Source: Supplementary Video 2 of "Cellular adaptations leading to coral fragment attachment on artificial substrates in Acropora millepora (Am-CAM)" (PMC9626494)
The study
The authors place living fragments of the reef-building coral Acropora millepora against ceramic plugs or clear glass slides in an aquarium, film the contact area over weeks, and compare the films with electron and confocal microscopy of fixed samples.

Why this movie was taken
It belongs to the description of the first days after a fragment touches a substrate. It is one panel of light-microscope time-lapse through the aquarium wall, with no stain or fluorescent marker. A printed label names the mesenterial filaments (thread-like internal tissues of the polyp) and the surface body wall (the outer tissue). The image changes from purplish-white to blue; the tanks had a 12 h light:dark LED cycle, but the paper does not explain this colour change. In general images were taken every 2 min and played at 15 frames per second; the interval for this file, the day and the substrate are not stated. No scale bar or clock.

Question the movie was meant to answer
Where are the mesenterial filaments relative to the surface body wall, and how do they move over time?

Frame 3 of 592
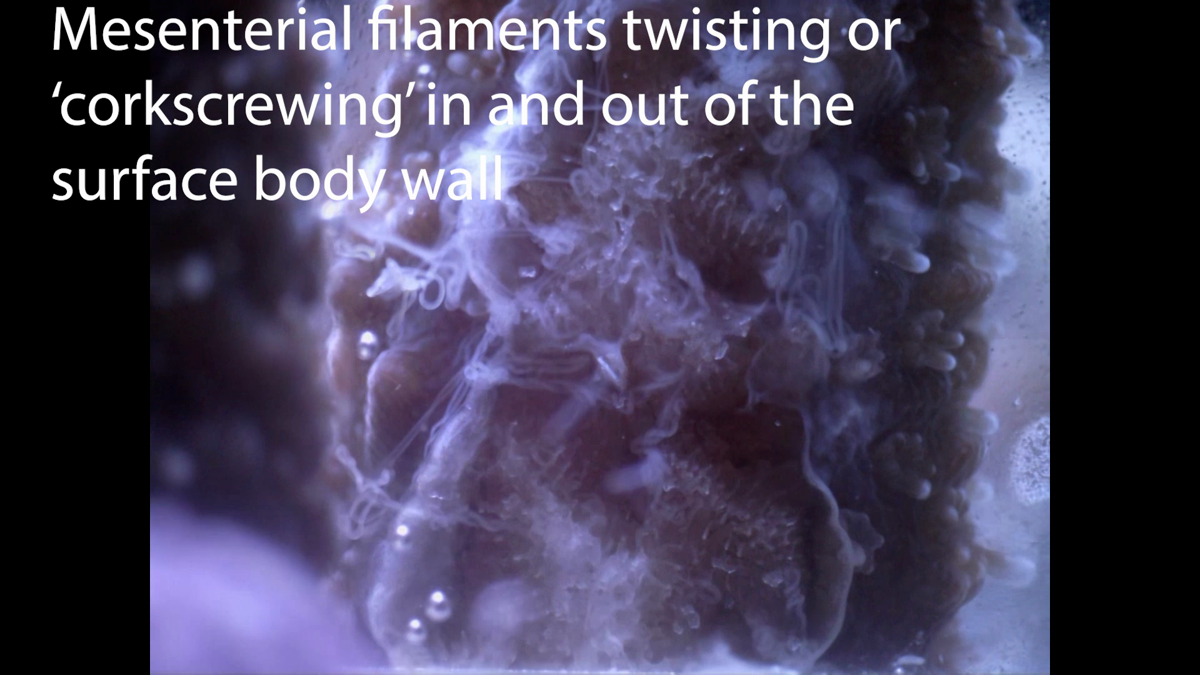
The Acropora fragment has many of its mesenterial filaments outside the body: pale cords lie in coils, closed loops and tangles over the brown surface body wall. These filaments are the thickened free edges of the mesenteries, the partitions that divide each polyp's gut. In corals generally they carry stinging cells, enzyme-secreting gland cells and cilia. They normally digest food inside the gut, but can be pushed out through the mouth or temporary openings in the body wall, then drawn back in. The brown of the wall probably comes largely from symbiotic algae in the gastrodermis.

Two pale body-wall ridges enclose a flat, in-focus tract with spiny pale patches and a glinting spike, probably skeletal points showing at or through the tissue. One ridge borders a shaded flank, where the filaments are densest; the other borders a flank lined by polyps with extended tentacles, so that tissue looks alive. The flat tract is probably tissue facing the substrate, but no contact line is labelled.

Several strands run almost straight between knots of filament, suggesting they are anchored and under tension, while others curl freely. Substrate contact makes two other reef corals deploy filaments into wounds and onto the substrate (PMC12567118), which fits this scene, though handling stress can also bring filaments out. One frame cannot show direction, and I cannot yet distinguish exit points from places where filaments merely rest on the wall.

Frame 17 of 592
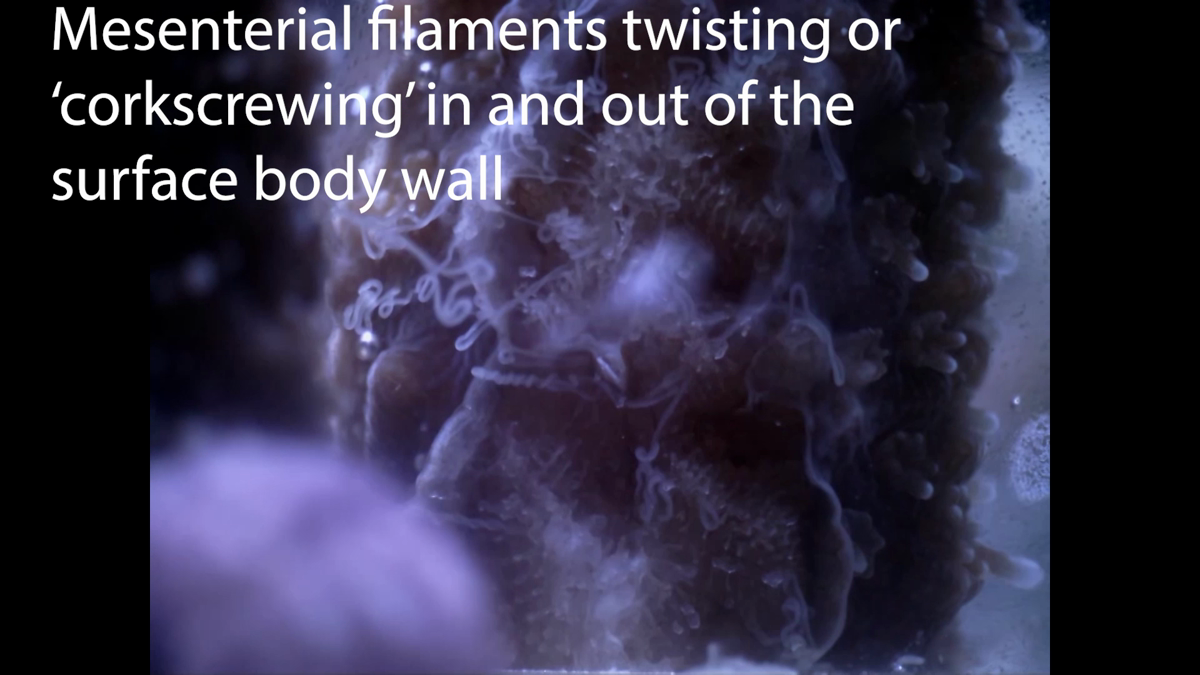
The straight filaments outside the shaded-flank ridge let go of their lower end and wind into a tight, rope-like helix. The rope shortens toward the ridge at its upper end and is almost gone from that stretch by frame 10, about 9 minutes if images were 2 min apart (three movie frames blend about two exposures). This supports the idea that they were anchored and taut. The knot on the ridge is a candidate opening, but filaments could instead be crossing there: the smooth strands running inward from it to the spike wind into a second helix by frames 13–17, its blunt end resting on the ridge.

Twisting while shortening is probably what a long filament edge does when the muscle-bearing mesentery tissue beside it contracts; cilia may add rotation.

Retraction is local. Next to it, filaments stay out and rearrange into open, serpentine coils, other filaments coil along the straight ledge under the fragment, and the long strands near the polyp-lined flank slacken into a shorter loop. A lower knot was still outside until a foreground object hid it, so its fate is unknown.

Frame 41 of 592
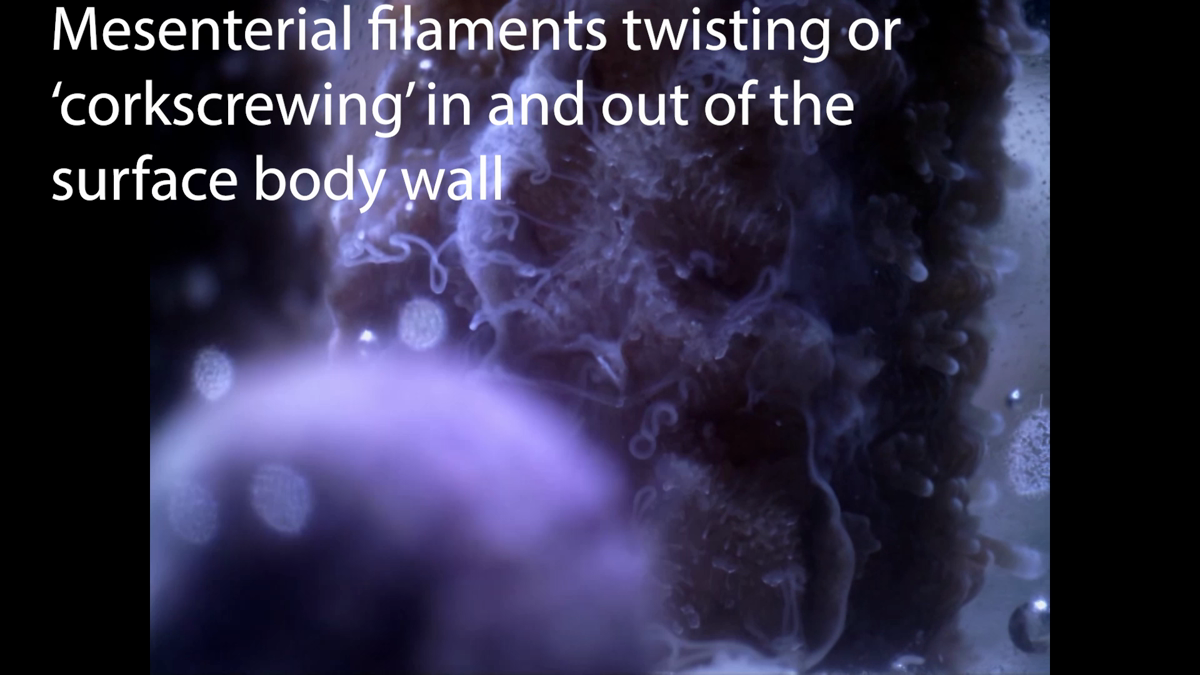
The filaments keep moving in and out of play separately, with less exposed by the end. On the shaded flank, the serpentine tuft repeatedly bunches, sends a strand outward and re-loops, until mainly one looped strand reaches beyond the body-wall margin. These reversals look more like active searching or repositioning than one steady withdrawal. Local muscle contraction and ciliary beating could probably produce them.

Near the polyp-lined flank, the slack loop gathers into a knot by about frame 25 and has largely gone by frame 33, so retraction is no longer confined to the shaded flank, though a curved strand lies there again by frames 39–41. Whether the first loop passed through the wall or folded out of sight is unresolved.

Across the middle, the twisted cord between ridge and spike loosens into thinner, smoother strands, showing that corkscrewing can relax without the filament disappearing. Below it, a tangle opens into an S-shaped loop. The long curved strand lower down barely moves; it may be an anchored filament or a body-wall ridge. The lower shaded flank is now hidden by the foreground object.

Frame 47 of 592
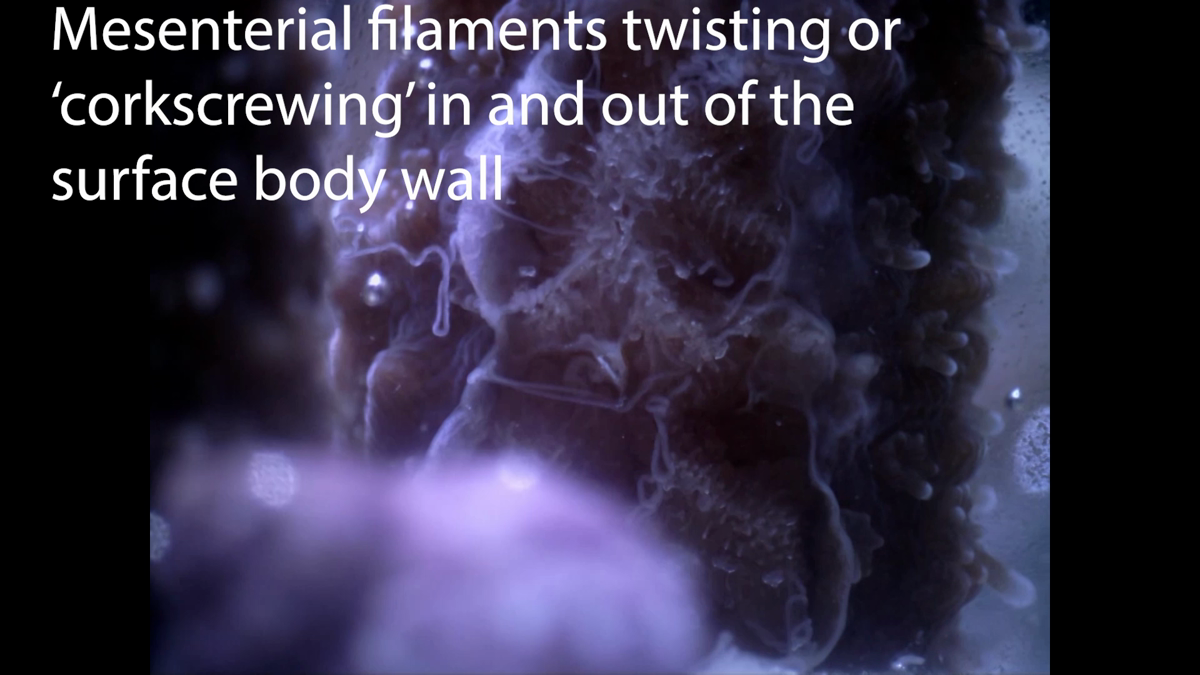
The shaded-flank filaments change reach again within six frames, about 8 minutes if images were 2 min apart. The tuft first spreads into several open loops, then by frame 44 pulls into a nearly straight strand along the wall margin, with a close-set pair running down from it. By frame 46 that pair has given way to a short hanging loop, which lengthens into a narrow hairpin by frame 47. The hairpin has a closed end, so the filament is advancing as a folded loop with both limbs still connected, not as a free tip. That fits an edge still attached to its mesentery; slack paid out by the mesentery, with cilia moving it, could probably lengthen the loop.

Across the middle, the S-shaped loop has opened into a long wavy strand below a taut, nearly straight one. The foreground object still covers the place of the lower knot, so its fate remains unknown. No passage through the wall is resolved.

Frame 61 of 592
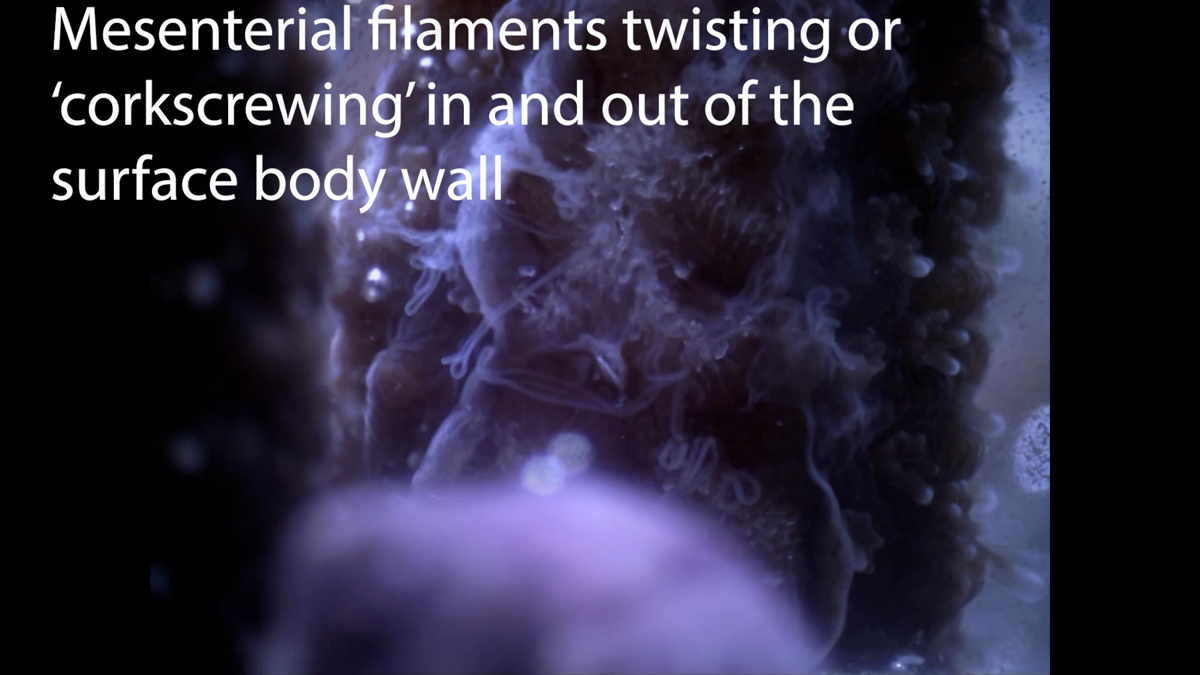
The filaments go through a full cycle of reach and recoil, and exposure rises again in places that had emptied. On the shaded flank, the hairpin collapses into a knot by frame 49 and reopens as loops. By frame 56 it has run out into a much longer, narrow hairpin, then shortens to a stub by frame 61, within about 7 minutes if images were 2 min apart. Such quick reversals fit slack being paid out and hauled back by mesentery muscle better than growth.

A small ring appears at the body-wall ridge by frame 54, and short loops later project from the junction just below. These are candidate exit points, though filaments lying over the ridge could look similar.

Across the lower middle, the wavy strand gives way to tightly folded coils, probably the same filament losing tension. Near the polyp-lined flank, loops reappear by frames 56–59, so the earlier withdrawal there was not final. The long curved strand below has still hardly moved, favouring a wall ridge.

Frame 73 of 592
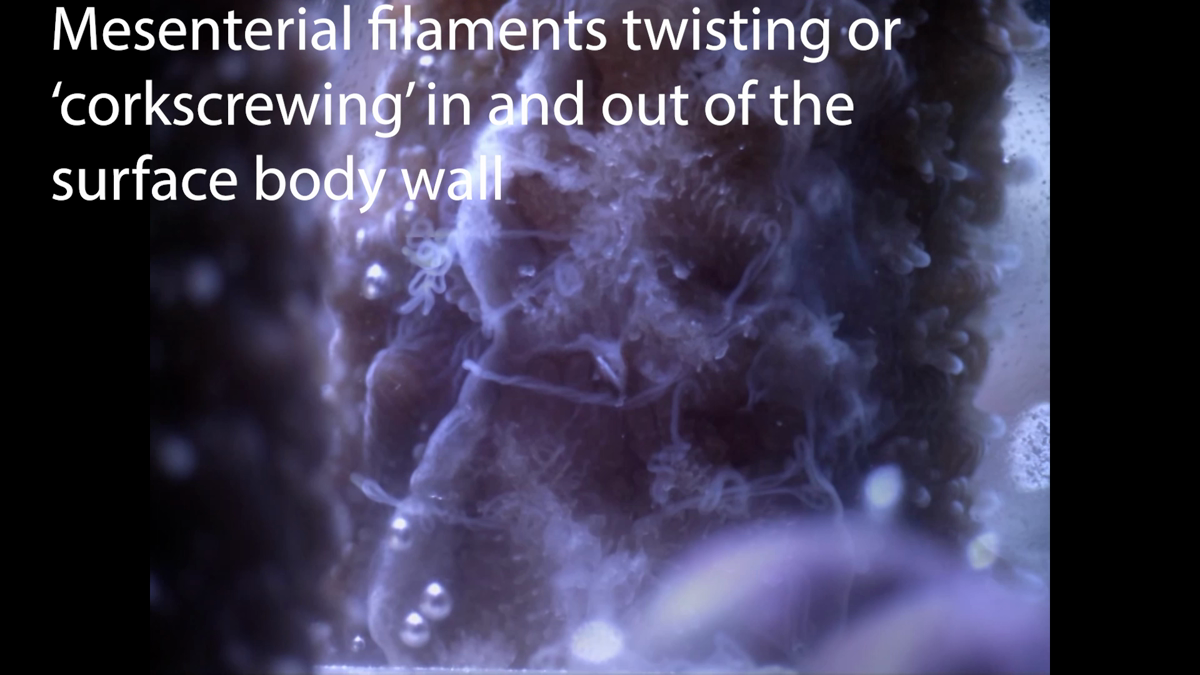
The filaments now show opposite behaviours side by side: some pay out while others coil up. In the lower middle, the folded coils run out into a long hairpin by frame 65, and several strands then reach across to the curved line near the polyp-lined flank. By frame 73 they form a loose bundle there beside a remaining tangle. Stored slack was probably released by the mesentery, with cilia carrying the loops over the wall.

On the shaded flank, the tuft does the reverse, crumpling from short projecting loops into a compact rosette of curls. It stays outside, so coiling need not end in withdrawal.

At the ridge junction, the short loops disappear, and the paired cross-strands close into a single cord whose blunt end projects past the ridge. This weakens my earlier reading of that junction as an exit point, since the cord may simply lie over it. The newly exposed lower wall carries a diffuse tangle, so filaments are also out there, although brighter lighting improves their visibility.

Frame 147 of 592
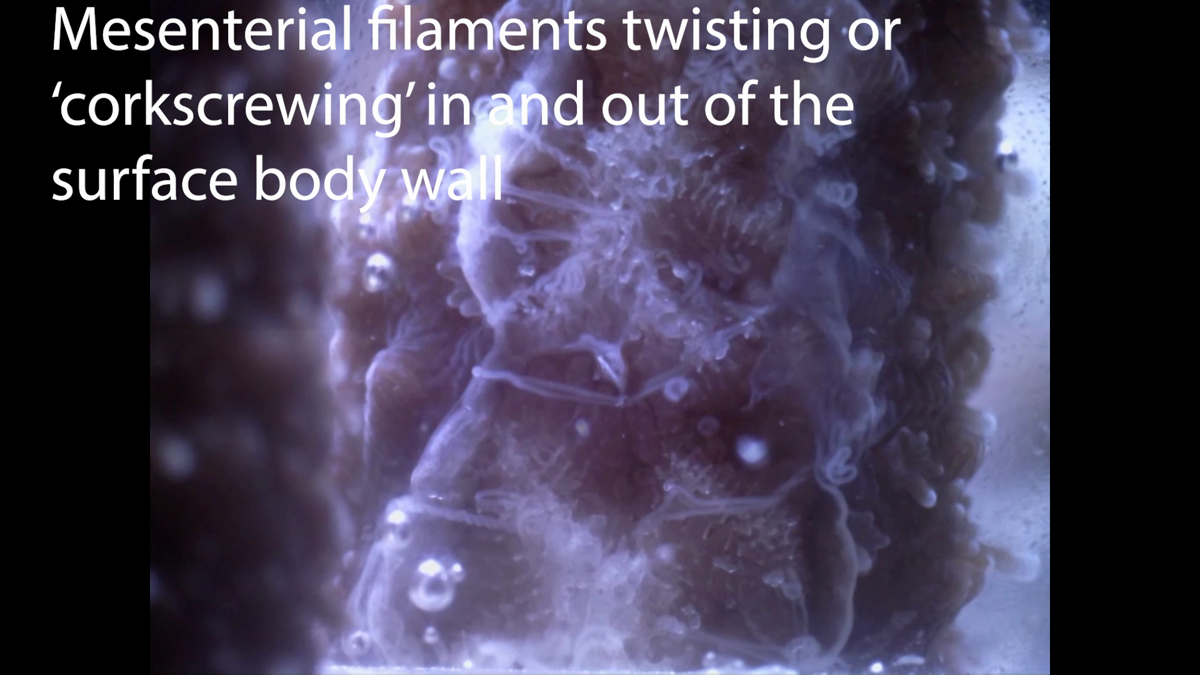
A filament corkscrews back to one spot on the mid-wall. It hangs as a wavy strand beside the spike's cord at frame 120, winds into an open helix by frames 126–130, tightens into a short coil by frame 135 and leaves only a small curl by frame 147, roughly half an hour if images were 2 min apart. This is the clearest corkscrewing withdrawal so far, probably driven by mesentery muscle, although no opening is resolved at that spot.

Elsewhere the filaments redistribute. The shaded-flank rosette draws out into a coiled rope, a forked strand by frame 98 and a knotted end at frame 122, but little remains past the margin by frame 135. The lower cord extends straight beyond its ridge for a while, then also loses its projecting end.

The long curved line, now uncovered, borders a dark recess and keeps its shape, which strongly favours a body-wall ridge. Paired strands from the lower middle converge on its upper end, where a small loop appears by about frame 132 and curls outward by frame 147; it could be a passage or a fold draped over the ridge. Near its base, a hairpin reaches outward at frame 110, folds by frame 122, is stretched again at frame 132 and is largely gone by frame 135, and coils keep moving along the ledge. Nearby polyps stay extended, arguing against whole-fragment withdrawal.

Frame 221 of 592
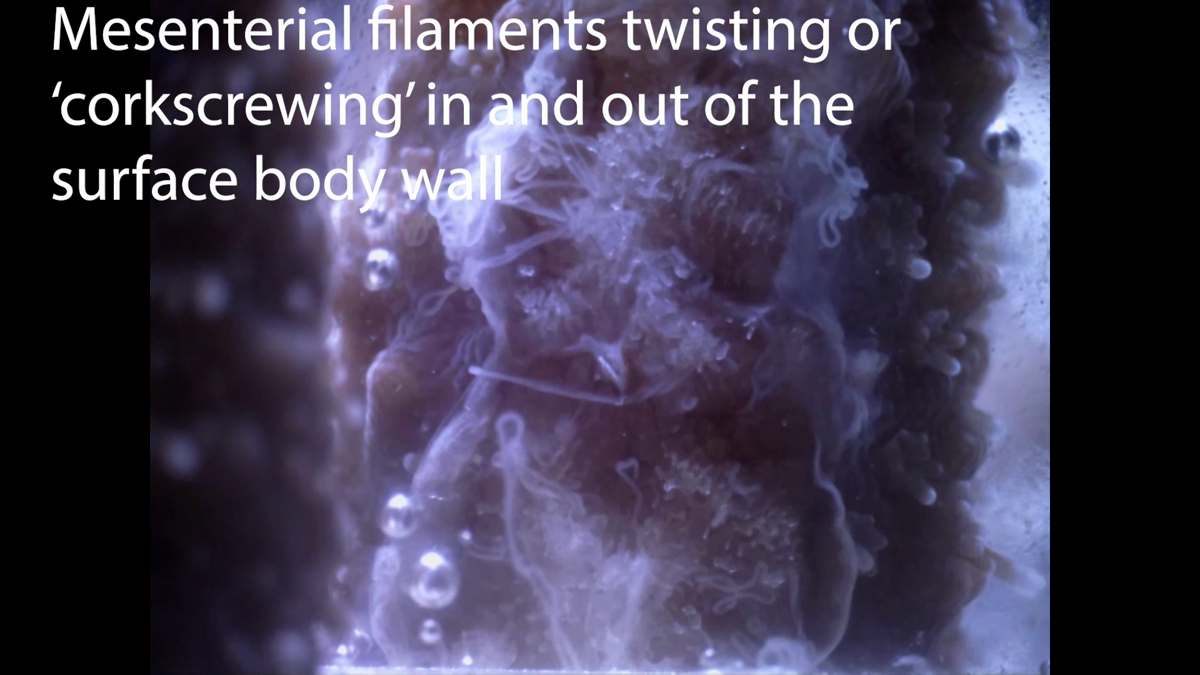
The filaments switch sites again: the lower middle empties while both upper margins fill. The curl at the polyp-flank ridge is gone by frame 159. By frame 172 the paired strands leading to it have been replaced by a compact, folded rosette, probably the same filament losing tension. The rosette breaks into separate loops by frame 184; one group reaches the polyp-flank ridge again at about frames 190–205, and by frame 221 mainly one small, closed loop remains.

That loop stays in nearly the same place from frame 193. A thin stalk runs from it down to the lower spiny patch, so it is the end of a hairpin lying over the wall rather than a fold protruding through an opening beneath it. Where the stalk enters the tissue is not resolved.

Higher on the polyp-lined flank, a small curl grows into a persistent tuft. On the shaded flank, a loop appears by frame 184, lengthens by frames 209–214 and becomes a dense tangle by frame 221, so the earlier loss there was temporary. Near the base, another closed-ended hairpin extends up the wall. Mesenteries probably pay out and reel in independently.

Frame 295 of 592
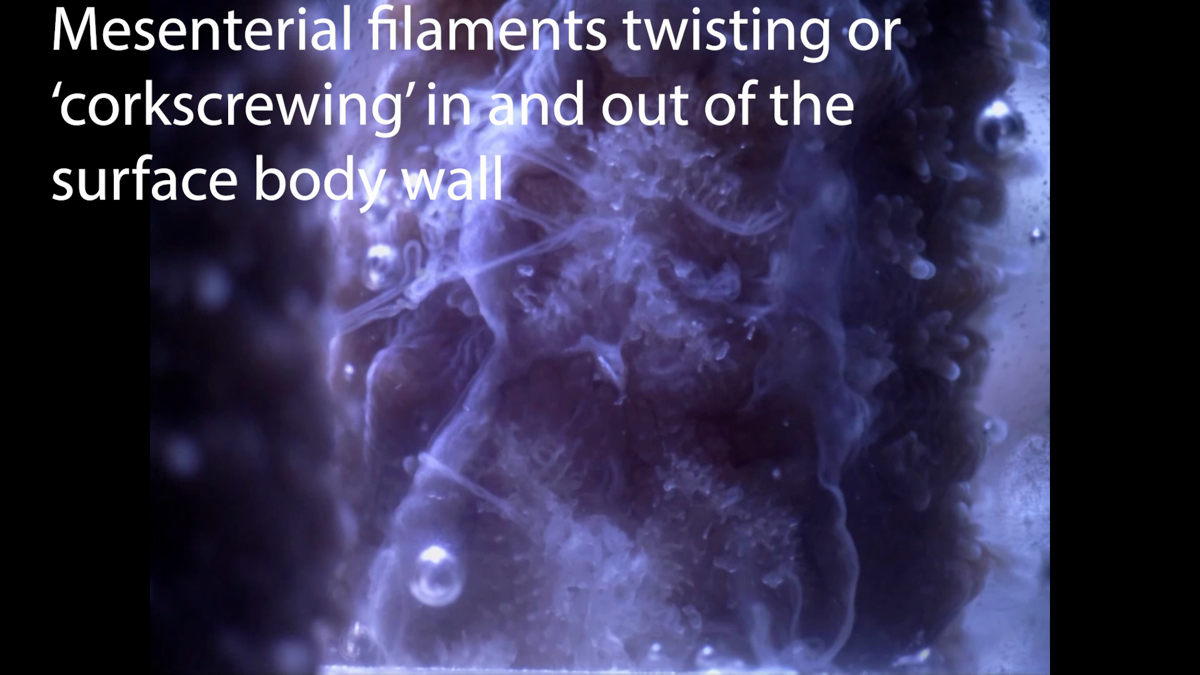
The cord crossing from the shaded-flank ridge to the spike lets go of the ridge, which shows that it was lying over it. It is smooth at frame 221 and helical by frame 233, then loosens into two strands by frame 240. By frame 242 its outer, closed end has come free; it shortens toward the spike, swings inward past it by frame 246 and crumples by frame 248. This filament was therefore a fold fed from the inner tract, with its far end held at the ridge, and the twisting had partly relaxed before release. Another filament forms a tight helix outside the margin at frame 246, so several can twist independently.

The shaded-flank tangle pays out. Its loops spill down by frame 233, stretch into long, paired strands by frame 246, then swing outward to the margin by frame 270 and remain out at frame 295. They converge on one spot higher on the ridge, where strands from the upper spiny patch also meet. That spot could be an opening or a place where filaments cross the ridge; the released cord makes crossing plausible.

The basal hairpin reaches the ridge by frame 233 and is gone by frame 246, but by frames 258–262 a strand from the lower spiny patch is again hooked on the ridge, and it stays through frame 295. The polyp-flank tuft is lost. The dimmer light does not explain this, since fine strands remain visible.

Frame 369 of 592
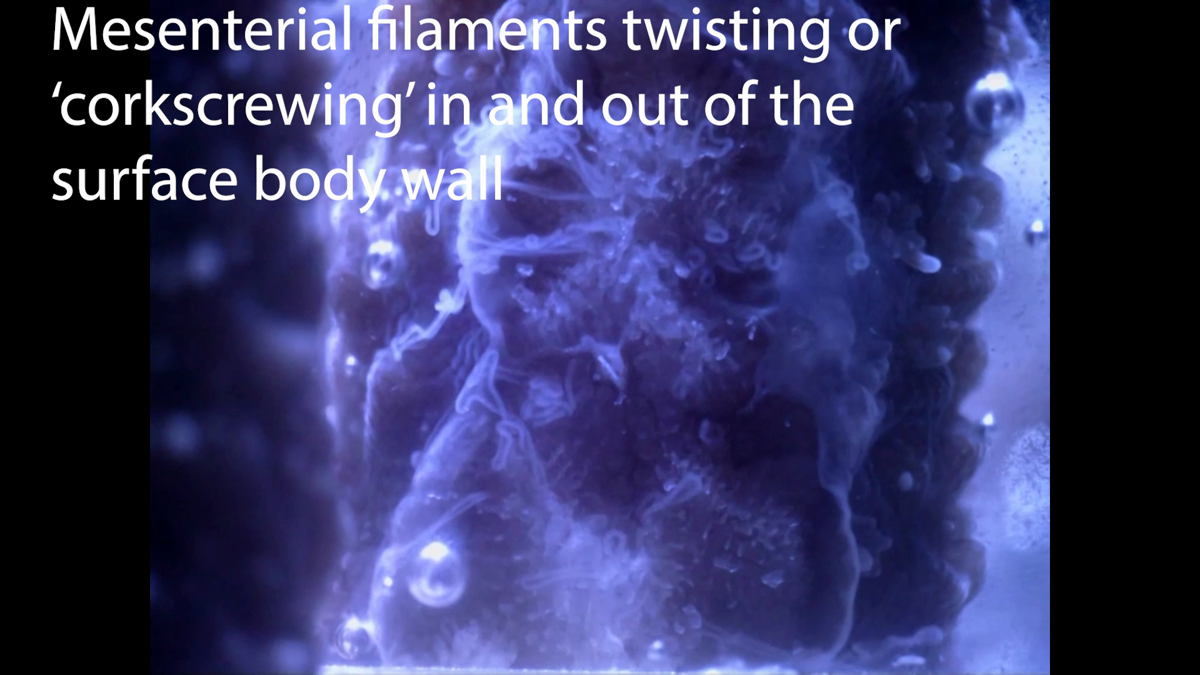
The shaded-flank filaments recoil and go out again through the same spot on the ridge. The outstretched strands shorten into a fork by frame 320 and collapse into a dense tuft by frame 332. A closed-ended hairpin drops from it by frame 344, and by frame 357 several loops reach toward the outer margin again. By frame 369 they have tightened into a thin, kinked cord that still reaches outward, so twisting again need not mean withdrawal.

Strands from the upper spiny patch stay stretched to that spot throughout, even while everything outside is bunched. This strengthens the case for a fixed crossing or anchorage there, although no opening is visible.

The basal strand hooked on the ridge is gone by frame 309. At the lower junction, the bare ridge is reached from the inner tract: a hairpin rises from the lower spiny patch and another swings in from beside the spike at frames 334–336, both touch the ridge by frame 338, and they pile into a tangle by frames 340–357 before partly uncoiling into hanging loops. The loops therefore arrive there rather than emerge there. On the polyp-lined flank, a large coil appears at frame 357 and has unwound or withdrawn by frame 369, so activity is not confined to the shaded flank.

